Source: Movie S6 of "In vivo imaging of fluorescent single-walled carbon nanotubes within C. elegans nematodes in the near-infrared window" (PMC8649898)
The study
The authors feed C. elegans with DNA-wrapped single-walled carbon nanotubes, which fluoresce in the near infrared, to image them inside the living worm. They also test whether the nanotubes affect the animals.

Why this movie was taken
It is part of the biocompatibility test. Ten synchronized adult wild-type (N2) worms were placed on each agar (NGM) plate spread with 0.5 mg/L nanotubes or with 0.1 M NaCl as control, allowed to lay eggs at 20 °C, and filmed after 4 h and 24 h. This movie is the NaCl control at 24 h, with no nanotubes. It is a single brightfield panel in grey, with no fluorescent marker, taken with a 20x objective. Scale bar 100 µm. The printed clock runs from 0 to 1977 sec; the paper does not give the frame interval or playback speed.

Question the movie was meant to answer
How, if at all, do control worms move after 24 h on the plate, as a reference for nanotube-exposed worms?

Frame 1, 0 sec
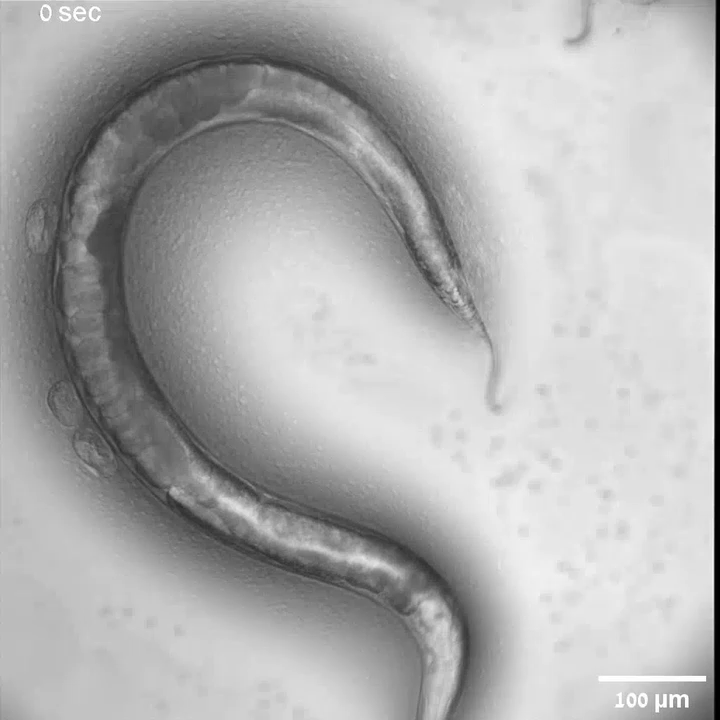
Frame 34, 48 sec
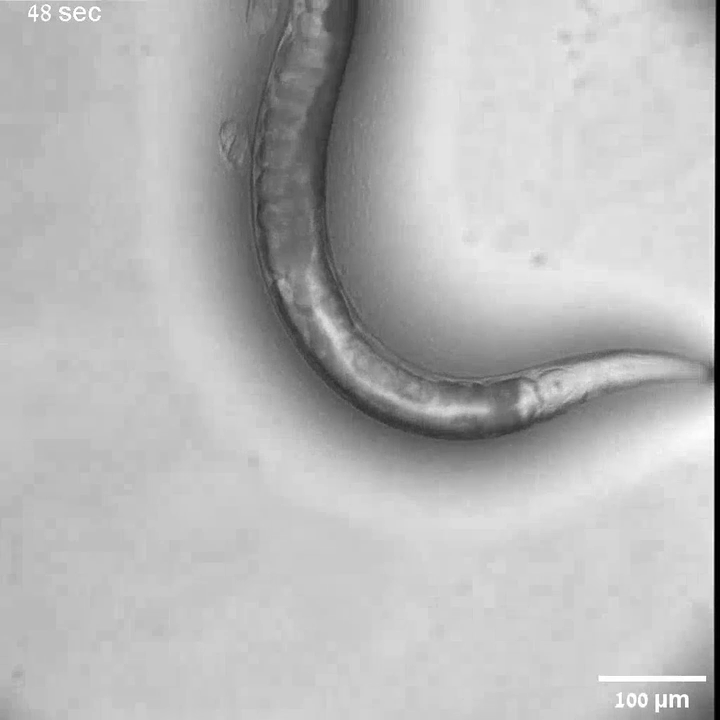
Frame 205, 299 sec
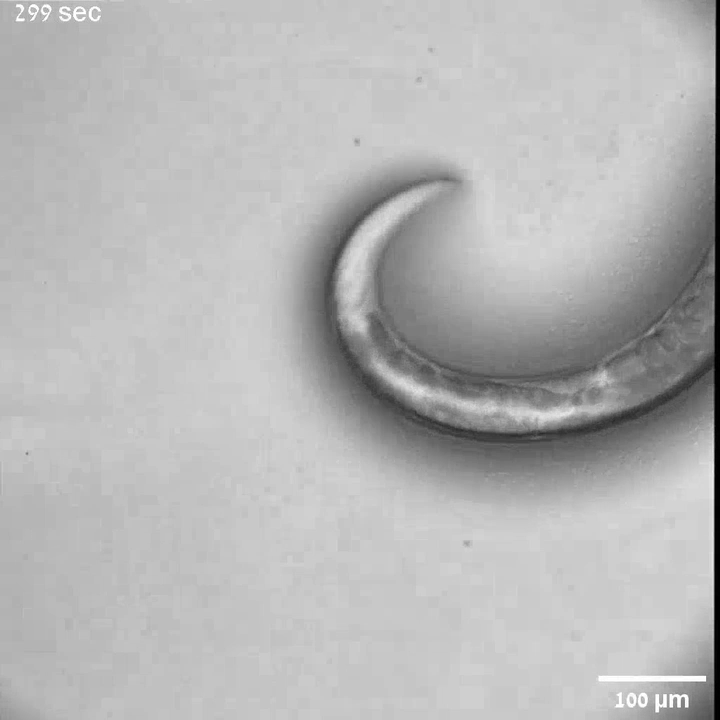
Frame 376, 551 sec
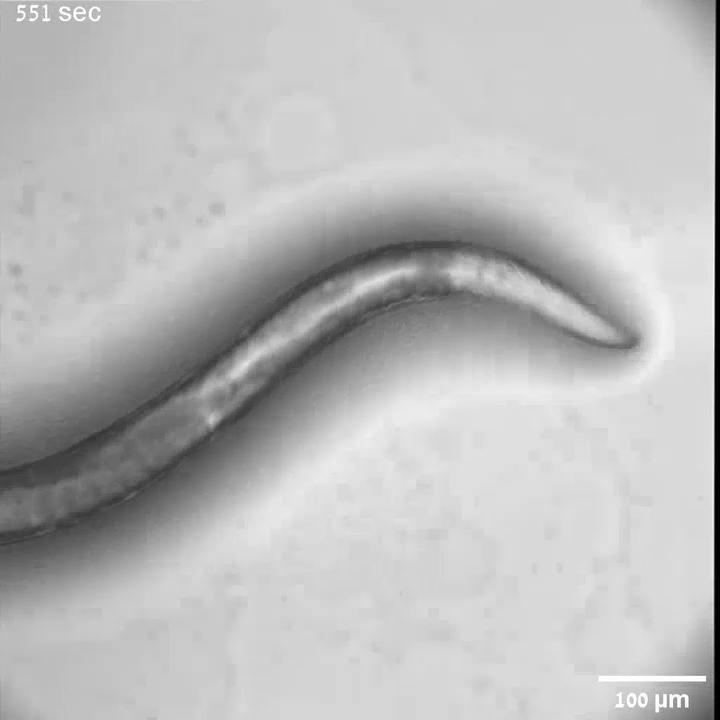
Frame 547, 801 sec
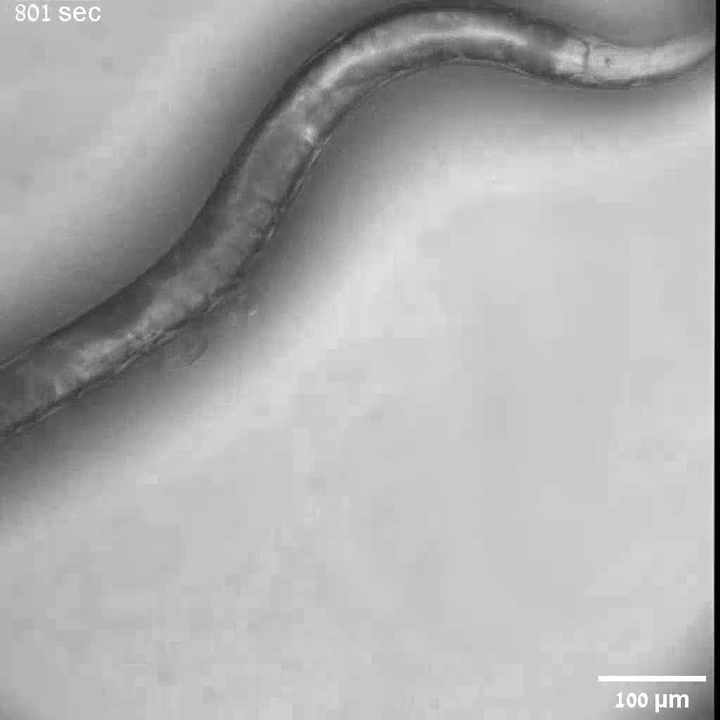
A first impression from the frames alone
The clock advances in uniform ~4.40 s steps, one per three encoded frames, implying about 450 source images with each repeated or interpolated. Seen: every printed time on the sheets is close to a multiple of about 4.40 s (48, 57, 110, 167, 224, 281, ... 1977), and frames 1194 and 1195 carry the same 1753 s. Frame number divided by three, rounded to the nearest whole number, gives the image index. Inference: the movie holds about 450 source images, not 1349 independent ones. If the 80 ms stamp of the companion movie applies per encoded frame, one image lasts about 0.24 s. If it applies per source image, the correction is about 55-fold rather than 18-fold. The notes' speed and head-frequency corrections depend on this choice. Only the 18-fold version gives ordinary crawling (roughly 145 µm/s from 8 µm/s); the 55-fold version gives roughly 440 µm/s, implausibly fast for routine crawling.

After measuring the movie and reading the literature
Movie clock reflects dropped frames, not repeated ones
The printed clock fits a worm movie made from about 1,800 pictures stamped 1.1 seconds apart, of which about one in four was lost in file conversion; the 1.1-second stamp may itself be wrong for this crawling worm, but that could not be proved.

A control worm is a useful reference for movement only if its time axis is right. First, the limit: the decode keeps every third frame of this movie, so whether hidden frames differ could not be seen, and there are no acquisition metadata.

The reader saw the clock rise about 4.4 s per three frames and inferred 450 pictures, each repeated. The cadence is real; the inference fails. The 'same' time at 1194 and 1195 is the viewer returning the nearest kept frame. Reading all 450 clocks, the best constant step leaves 125 errors, whereas one rule leaves none: picture number = round(frame offset x 40/29.97), stamped at 1.1 s and truncated. It also accounts for two longer steps, near frames 376 and 1126. About 1,800 pictures went in and a quarter were dropped.

The same rule fits 5 of 5 other movies: mmc2, mmc5 and mmc9 at 1.1 s, mmc3 and mmc4 at 60 ms. In mmc9 every frame is visible: none repeats, the clock skips, and 54 of 54 values fit. The paper supplies an independent check. Fig. 4A prints panels at 42 and 47 s, yet mmc9 jumps 41 to 44 and 46 to 48: exactly the pictures the rule says were lost.

The 18-fold versus 55-fold choice therefore disappears; the stamps differ by 1.1/0.06 = 18.3.

Is 1.1 s true for this worm? This part is inference. It suits the near-infrared series, with its 1000 ms exposure and a Fig. S5 axis to 78 s. Head swings, judged by eye, take a similar number of frames here and in the 60 ms control (5, 33). With background motion removed, mmc5, stamped 1.1 s, moves 2.6 px per kept frame, like mmc3 (3.2) and mmc4 (2.7), stamped 60 ms. Against this reading, the main movie moves 14.4 px, about five times more than the 60 ms movies, and only 15 of 56 pairs could be corrected. That is 56 um/s at 0.24 s per kept frame but 3 um/s at 4.4 s. Worms dwelling on food do move slowly, so the printed clock is not excluded. A reversal lasting about 35 s by the clock makes it less likely.

The passages read give no timing for S6, nor does the supplement; Fig. 2 shows only 4 h stills. The paper's statement of similar mobility does not rest on the clock. This is an encoding artefact with a possibly mislabelled time axis in S5 and S6: a warning for anyone measuring speed, and no new biology.

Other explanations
1. 450 source images each shown three times. For: about 4.4 s per three frames. Against: a uniform clock misprints at least 125/450; two 5.5 s steps unexplained; the seen repeat was viewer snapping; no repeats in mmc9. <2%.
2. 1349 source images at a uniform 1.468 s. For: same mean rate. Against: same misfit; 13/54 misses in mmc9; Fig. 4A images missing from mmc9. <2%.
3. Frame blending on conversion. For: hidden frames of main not viewable. Against: whole images missing and single legible clocks in mmc9, 54/54. About 2%.
4. The 1.1 s stamp is physically true for the main movie. For: it is printed; 3 um/s is possible for a nearly still or dwelling worm; main does not match mmc3/mmc4 in motion per frame. Against: repeated head swings and a reversal over about 8 kept frames would last about 35 s (by eye). About 18%.
5. Another true interval, neither 1.1 s nor 60 ms. For: the fivefold difference in motion per frame leaves room. Against: similar head-swing rate per frame to mmc4. About 7%.
6. A 55-fold correction. It exists only under tripling; the two stamps differ by 1.1/0.06 = 18.3 per source image and also per encoded frame. Rejected.

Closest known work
PMC8649898 (source, opened): nearest. Same movies; gives 1000 ms exposure and '40 times faster' for S9-11 but no timing for S6. Left as new: only the reconstruction of the file's timing and the suspicion about the stamp.
PMC8660023 (opened): on food, dwelling worms move slowly forward and backward; it uses 0.0165 and 0.03 mm/s as speed cut-offs. Same animal and setting, different question; it shows why slowness alone cannot refute the clock.
PMC9462848 (opened): tracks crawling and feeding worms; no numerical speed used from it.
PMC5886321 (search listing only): video metadata standards in general.
Frame dropping on frame-rate conversion is a standard artefact (established knowledge).

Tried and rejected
Hashing consecutive frames of the main movie: impossible, only every third is decoded. First OCR script returned nothing; replaced. Worm outlines were too ragged for automatic head tracking, so head swings are by eye. A first flow test found no stage-still pairs in main (0 of 63; medians in main 19.0 px, mmc5 3.1, mmc3 6.7, mmc4 3.0 over all pairs). The background-registered version, which recovered imposed shifts of 0, 6 and 20 px in all controls, gave 15 of 56 usable pairs in main, 51 in mmc5, 39 in mmc3 and 50 in mmc4. Uniform, floor and exactly-4/3 clock models rejected. The searches showed no correction notice or paper on these clocks.

